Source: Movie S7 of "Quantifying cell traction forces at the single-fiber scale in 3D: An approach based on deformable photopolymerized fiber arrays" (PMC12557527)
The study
The authors print arrays of suspended, deformable, fibronectin-coated hydrogel fibers by two-photon polymerization, film cells on them, and compute forces from fiber bending with a mechanical model.

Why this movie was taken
It is one of a set applying the method to adherent cells on fibers of different stiffness. A mouse NIH/3T3 fibroblast (Lifeact-GFP line; here a green 3D rendering) is on two orthogonal fiber layers: 80 µm fibers, 10 µm lateral spacing, medium exposure (700 µs, 8.3 nN/µm). Left half: fibers coloured by deflection (0–3.75 µm). Right half: fibers coloured by computed force density (0–6.75 nN/µm), allowed only where cell and fibers intersect; forces along the fiber axis are not measured. Each half has a small maximum projection (outer side), a large top view and a side view below. Bottom graph: contractility (summed force, nN) against time. Total 15 h; about 73 distinct frames. No scale bar; fiber spacing gives scale.

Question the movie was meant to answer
How do cell shape, fiber deflection, force location and total contractility change over time on these fibers?

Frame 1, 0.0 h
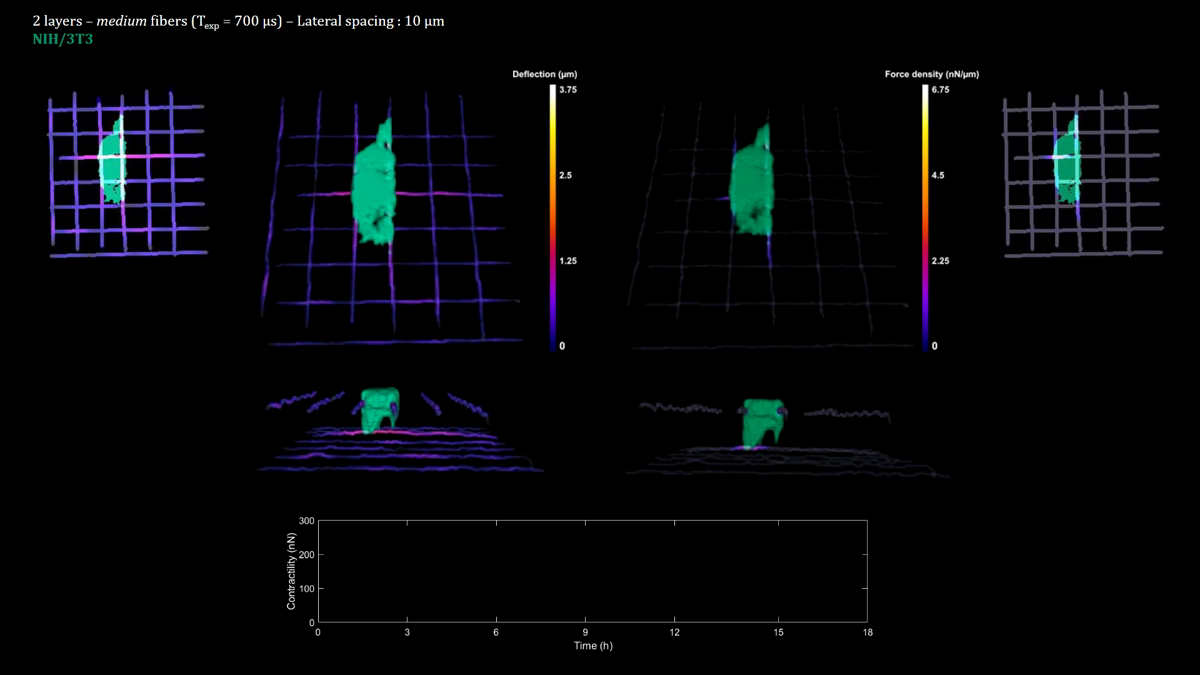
The system is a single NIH/3T3 fibroblast hanging in a compliant scaffold that doubles as its force sensor. The cell binds the fibronectin coat through integrins, whose adhesions connect to actin, marked here by Lifeact-GFP. In fibroblasts generally, myosin II pulls on that actin network while actin polymerization extends new protrusions. Any pull across a suspended fiber bends it, and the model converts the bending into force wherever cell and fiber meet; pulling along a fiber's axis goes unseen. The experiment asks how the cell divides its contraction among discrete anchor points in two layers, and how this changes as its shape changes over 15 hours.

At the start the fibroblast is compact but already attached in three dimensions. Its body bridges two neighbouring upper fibers, about 10 µm apart, and is elongated along them, with a narrow extension following one fiber. In side view, leg-like processes descend, and at least one reaches the lower layer. The crossing lower fiber there is the most deflected, by roughly 1–1.5 µm, so the cell is probably already pulling on it. Force density is mostly low where visible, suggesting modest tension, perhaps because adhesion is still early. The contractility trace is still empty, so there is no total to read yet.

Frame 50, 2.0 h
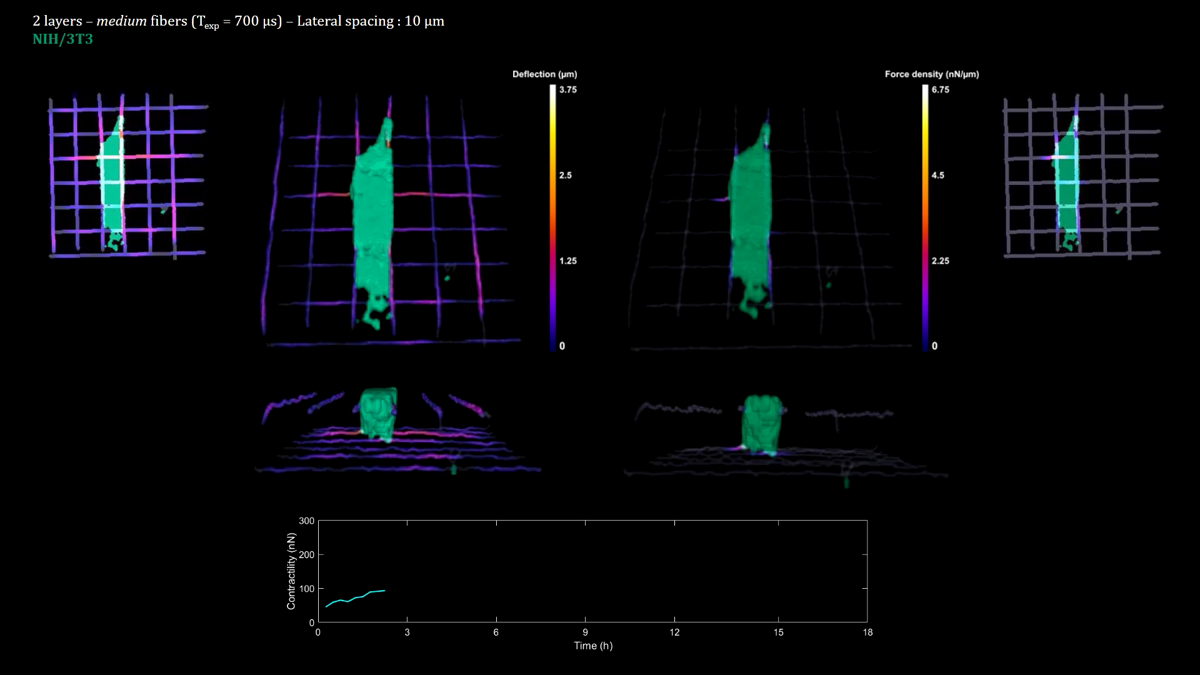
The fibroblast is spreading along its two upper fibers while its total pull roughly doubles, from about 45 to 95 nN. Nearly all growth is at the end opposite the narrow extension. Within about an hour a thin, patchy front advances some 20 µm, and the body then fills in behind it, taking the cell from roughly 35 to 55 µm long. Actin polymerization probably drives this front, with new integrin adhesions securing it to the fibronectin. The cell stays one fiber gap wide, so the fibers guide its elongation.

At the other end, the body draws back to a slender process on one fiber, which bends by roughly 2 µm beside it, suggesting a trailing attachment under tension. Below, the originally deflected lower fiber first bends further, peaking at about 2.5–3 µm near 0.5 and 1.0 h, then eases to about 1.5 µm by 2 h, when a second foot shows force on the lower layer. The total keeps rising while that first fiber eases, so load is probably shifting onto other contacts. Contractility thus rises as anchorage expands, although stronger myosin activity could also contribute.

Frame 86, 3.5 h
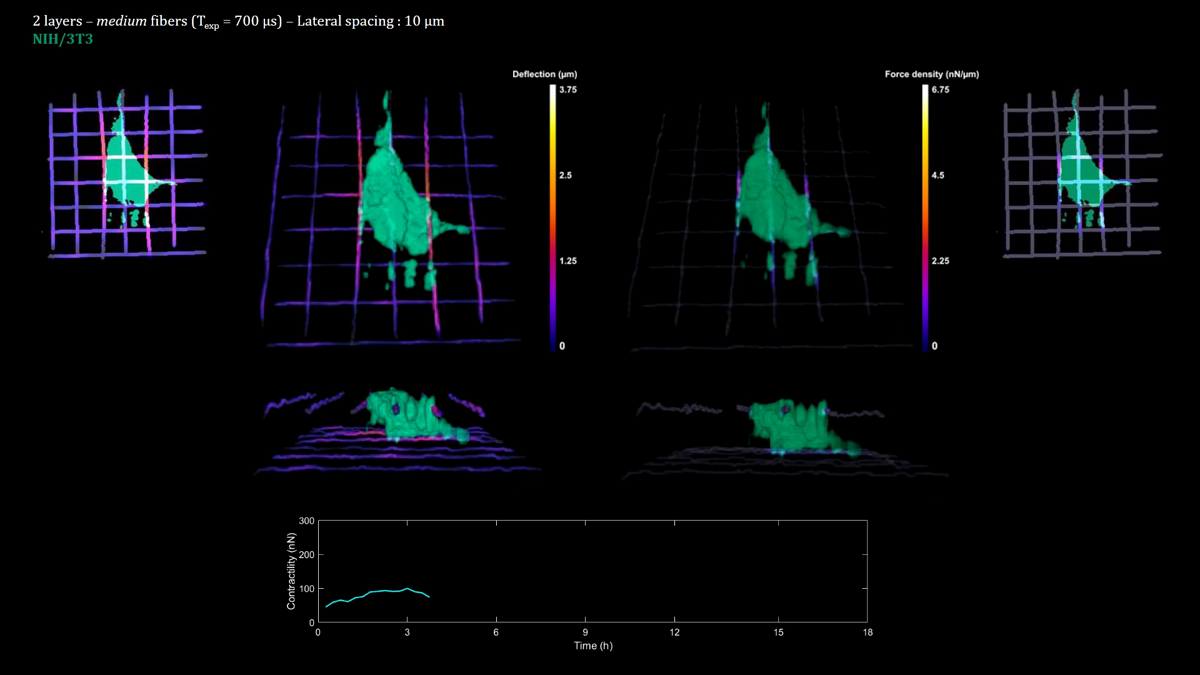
The fibroblast is switching its axis of spreading, trading a strip-like hold on two parallel fibers for a wider, roughly triangular one. A small bulge at 2.3 h grows sideways along a crossing lower fiber, becoming a wedge by 2.8 h and a thin process by 3.0 h. The wedge sits low in side view, so the lower layer probably served as a bridge. The end with the slender process also widens and sends patches further along both fibers at 2.8 h, but it has thinned to a strand again by 3.5 h. By then the body spans three upper fibers. The outer two are visibly bent and carry force at the cell's flanks, while the middle one bends little, perhaps because opposing pulls there largely cancel.

The earlier front meanwhile thins to patches and its body draws back. Contractility plateaus near 90–100 nN, then falls to about 75 nN after 3 h. Two lower fibers under the cell bend to about 2.5 µm between 2.8 and 3.3 h, then ease to about 1.5 µm or less, so the lower layer unloads as the upper flanks take up tension. Old adhesions there probably release before the new ones are fully loaded, although pulling along the lower fiber's axis would also go unmeasured.

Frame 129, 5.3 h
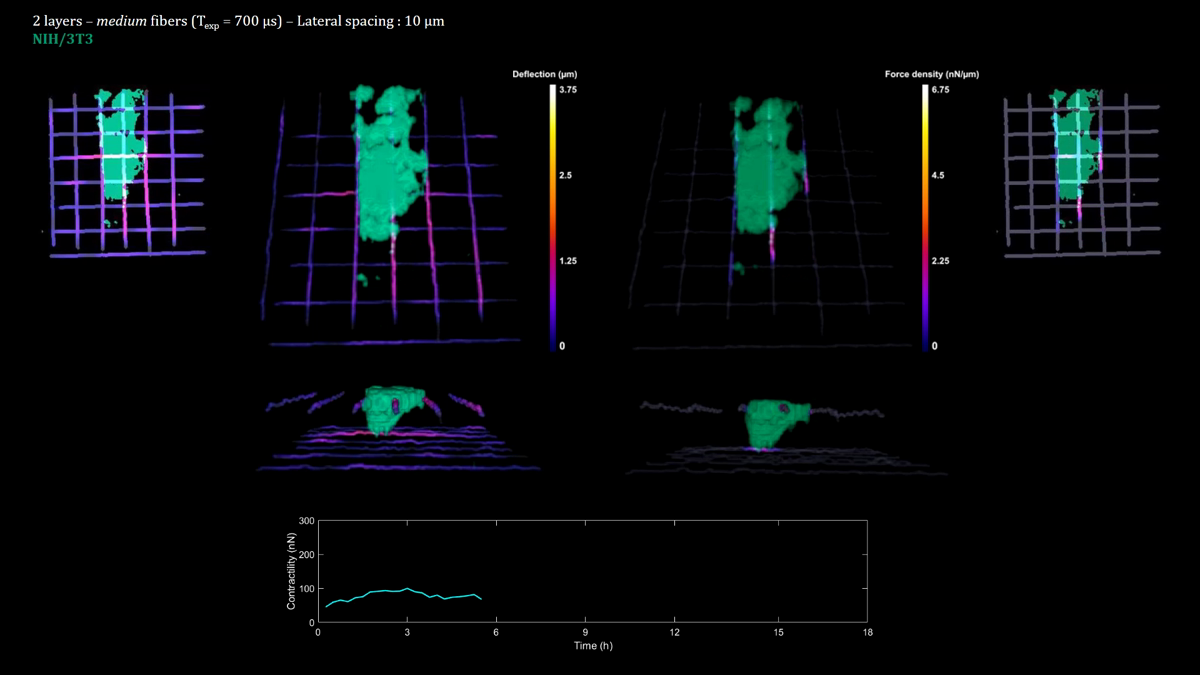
The fibroblast is settling a contest among three protrusions by reversing its polarity along the upper fibers. The sideways process is unsteady: it has almost withdrawn at 3.8 h, grows back along the lower fiber by 4.3 h with force at its tip on the way, breaks into patches at 4.5 h and is gone by 4.8–5.0 h, so that bridge was only an exploratory hold. The end I called trailing is the one that wins: it lengthens from 4.8 h and by 5.3 h has broadened into a wide front across three fibers. The opposite end kept sending out shifting thin patches until 5.0 h, but these largely vanish as that end tapers. Actin assembly and adhesion have probably been redirected to the new front.

Force moves with the polarity. One outer fiber, bent by nearly 2 µm at 4.3 h, relaxes, while the middle fiber now bends and carries force at the tapering rear, probably through a remaining adhesion. Contractility stays near 70–80 nN, so the cell mostly redistributes its tension rather than adding to it, with a foot still on the bent lower fiber.

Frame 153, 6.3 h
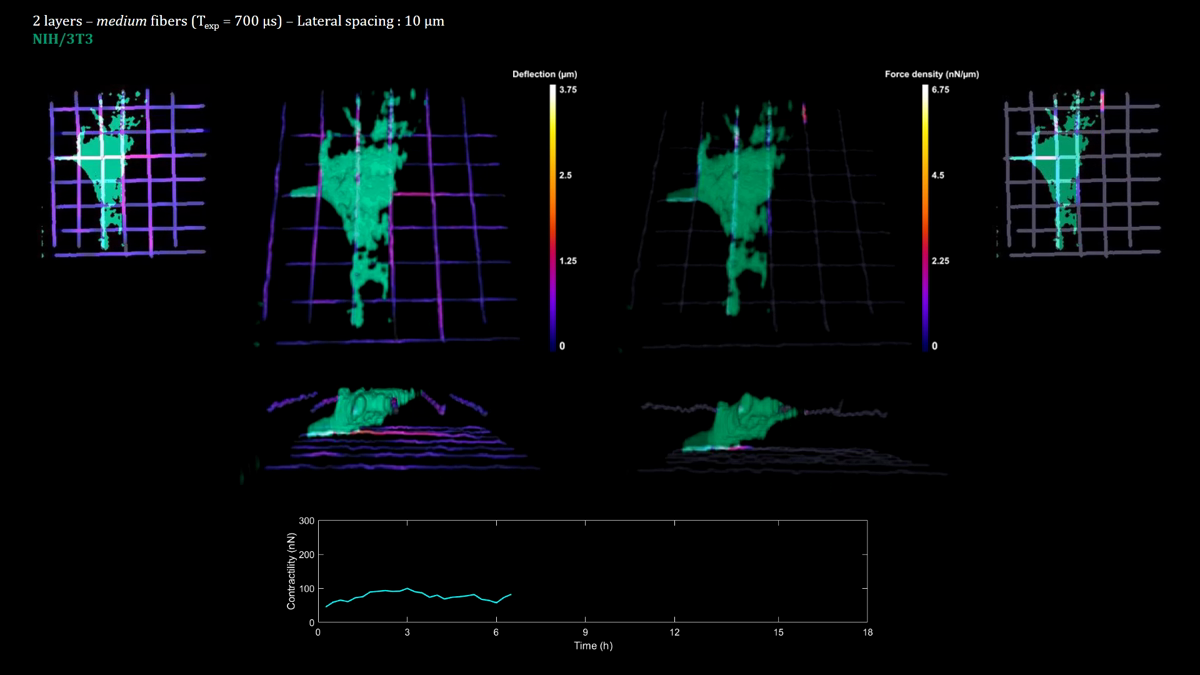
The fibroblast abandons the broad front that seemed to have won and rebuilds its grip sideways, so my calling that front the winner at 5.3 h was premature. The front is still wide at 5.8 h, but it breaks into patches by 6.0 h and the body draws back from it by 6.3 h. The opposite end fills outward at 6.0 h, then thins to strands again, so neither end along the fibers is stable.

Meanwhile, a process appears at 5.8 h along the bent lower fiber, shortens to a stub at 6.0 h, and by 6.3 h is longer than before, with the body widened behind it to an upper fiber on that flank. Side views show this process angling down to the lower layer, which again acts as a bridge. Contractility reaches its low of about 60 nN at 5.8 h, while the front is still wide, and recovers to about 80 nN as that front breaks up and the foot on the lower fiber carries more force. The broad front therefore held little measurable tension, perhaps because it was young or pulled along the fibers; the recovery probably comes from actomyosin pulling on the new foothold. A short force segment remains on the outer fiber beside the old front, perhaps a strand too thin to render or a fitting artifact.

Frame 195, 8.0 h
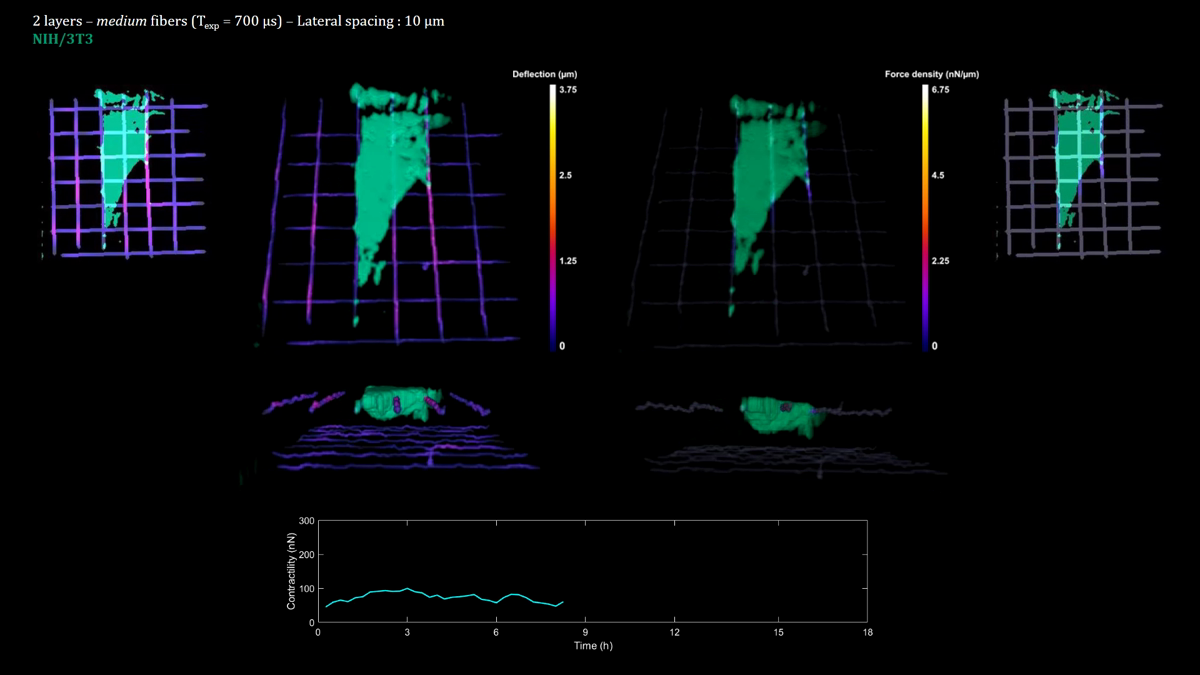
The fibroblast gives up its foothold on the lower layer and steps sideways by one fiber spacing, away from the process it had just built. At 6.5 h that process is missing from the rendered actin, yet its lower fiber still carries about 3 nN/µm where the tip had been, and the process is visible again at 6.8 h; some loaded strands are therefore probably too thin to render. By 7.0 h it is a branched strand whose force lies on the next lower fiber, and the fiber it had bent has straightened. It flares at 7.3 h, fragments at 7.5 h as the body shrinks to about one fiber gap, and is gone at 8.0 h. By then the body spans three upper fibers again, including the outer one it had let go of near 6 h, and no leg reaches the lower layer in side view.

Contractility falls from about 80 to 50 nN, then rises to about 60 nN with the regained hold. As the lower foothold fades, the upper fiber on the opposite flank bends by nearly 2 µm at 7.0–7.3 h, then eases. Force now sits where the regained fiber meets the cell's corner, beside a taut free edge that probably carries cortical tension. A brief force segment on this fiber at 7.5–7.8 h, before the body reached it, also fits the thin-strand explanation from 6.3 h.

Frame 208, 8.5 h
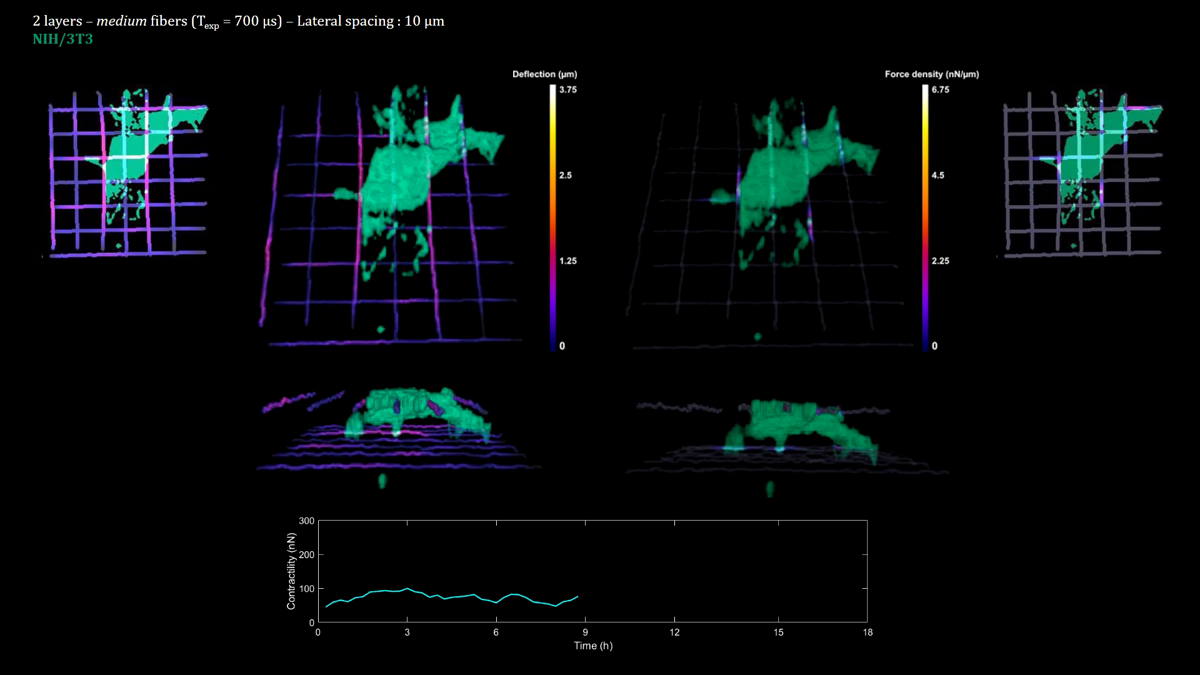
The fibroblast regains the lower layer within about 15 minutes and extends an arm further toward the flank it stepped to at 8.0 h. Legs descend by 8.2 h, and by 8.5 h the body arches over several feet, with a lower fiber bent and carrying force beneath the central one. The arm probably uses a lower fiber as its bridge, crossing a fourth upper fiber by 8.5 h, while a shorter process follows another lower fiber on the opposite flank. Losing the earlier foothold was therefore only a brief release.

At 8.2 h a small, strong force segment marks the arm's contact with the fourth fiber; it weakens as the arm broadens past it, perhaps because load spreads over more adhesions. Meanwhile the long taper breaks into patches and retracts, and the fiber it followed bends beside the body. Contractility climbs from about 60 to nearly 80 nN, consistent with actomyosin loading the new anchors. A force segment beside the patches fits the thin-strand idea.

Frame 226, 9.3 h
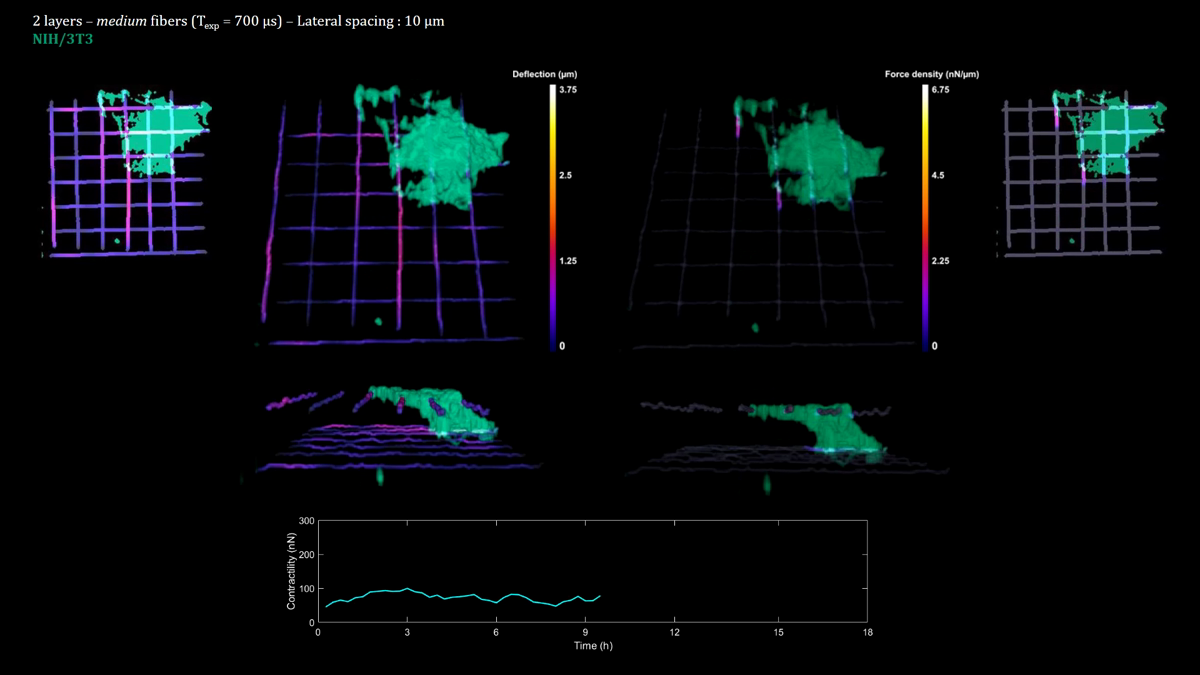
The fibroblast completes a sideways step, turning its exploratory arm into the new body position. By 8.8 h the central foot and the short opposite process are gone, leaving the arm as the only visible hold on the lower layer. The upper fiber at the abandoned flank bends most at this point, by about 1.6 µm, then relaxes by 9.0 h as the body clears it, which suggests a loaded rear adhesion letting go. Actomyosin contraction probably then draws the body toward the arm. By 9.3 h the cell is broad, with short spikes at its leading flank, and its former taper has disappeared.

The arm has thickened into a wide leg, with force along its lower-layer contact. The next upper fiber is now the bent rear anchor, while a thin remnant still carries force on the fiber left behind. Contractility has already dipped from nearly 80 to about 65 nN at 8.8 h, with the feet lost but the rear fiber still at its most bent. It stays there through the rear release and recovers to nearly 80 nN by 9.3 h, so the dip fits loss of the lower feet better than the rear letting go, and the recovery fits loading of the wide leg. The other feet regained at 8.5 h were therefore temporary; the arm was the lasting hold.

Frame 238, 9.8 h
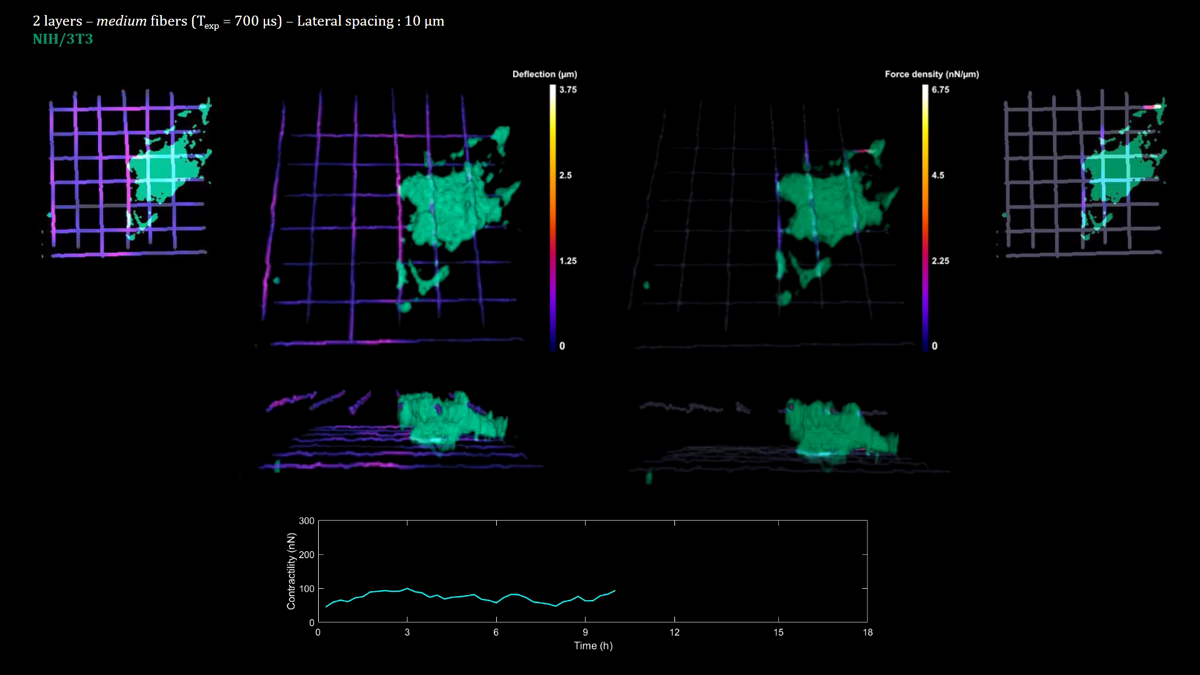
The fibroblast now shifts lengthwise along its upper fibers, about one fiber spacing toward the end opposite its remnant, while its total pull rises. At 9.5 h patchy protrusions appear ahead of the body on that side. The remnant meanwhile narrows and its tip reaches roughly 4.5 nN/µm, as expected if a few remaining adhesions carry a concentrated load. By 9.8 h it is gone and the force there has vanished, so the last hold on the abandoned fiber has released.

The slanted arm has become a thick column over the lower layer, with force beneath it, so the body has largely caught up with its foothold. Contractility climbs from nearly 80 to about 93 nN despite the release, suggesting that actomyosin now loads the remaining anchors more strongly.

Scattered actin fragments mark the corner the body has just left, probably trailing strands. One coincides with strong force on a lower fiber, though the fit may be less reliable so near the fiber's end.

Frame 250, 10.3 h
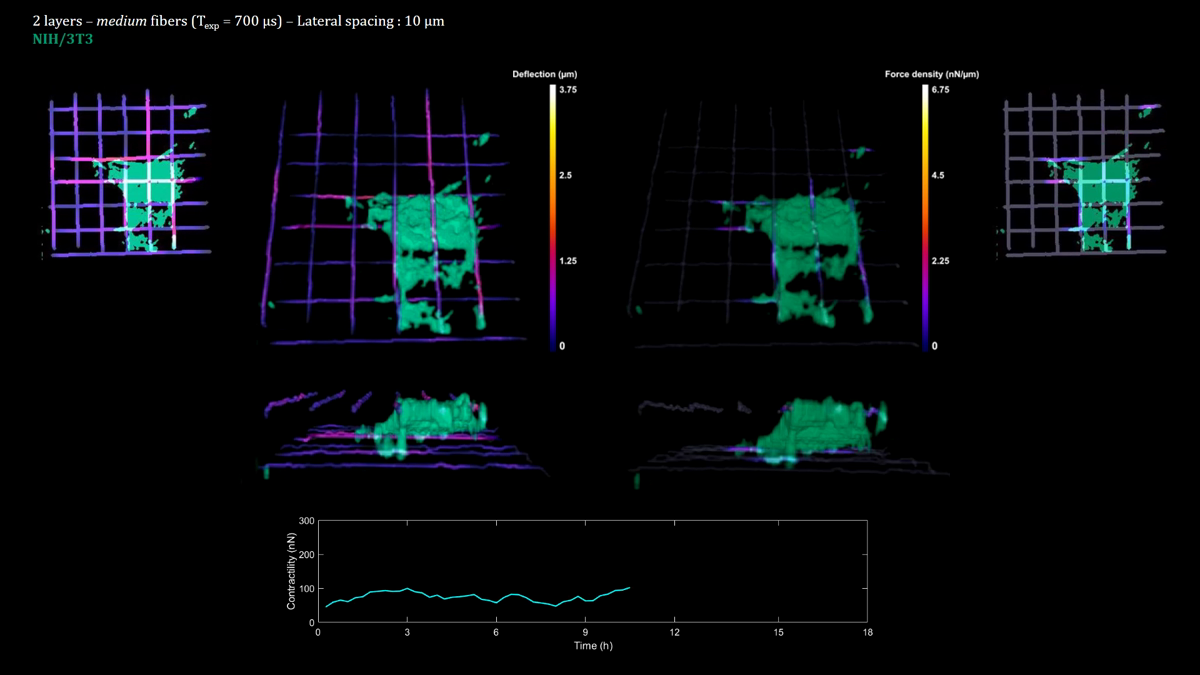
The fibroblast lengthens along its three upper fibers while pulling itself into a compact, grid-aligned body, and its total pull edges past its 3 h peak. By 10.0 h the sheet has filled toward the earlier patches, with an actin loop ahead of it; by 10.3 h the front spreads in patches toward the third fiber. The gap behind it may be a real opening or actin too thin to render. The flank that carried the arm has drawn in to the outer upper fiber, while new processes reach back along lower fibers toward the side abandoned at 9.3 h.

Tension follows this rearrangement. One outer upper fiber bends by about 2 µm at 10.0 h, then relaxes, as the middle fiber, the opposite outer fiber and lower fibers near the new processes bend more. Most trailing fragments and their strong force disappear, yet contractility rises from about 93 to 103 nN, probably because actomyosin is loading several anchors together.

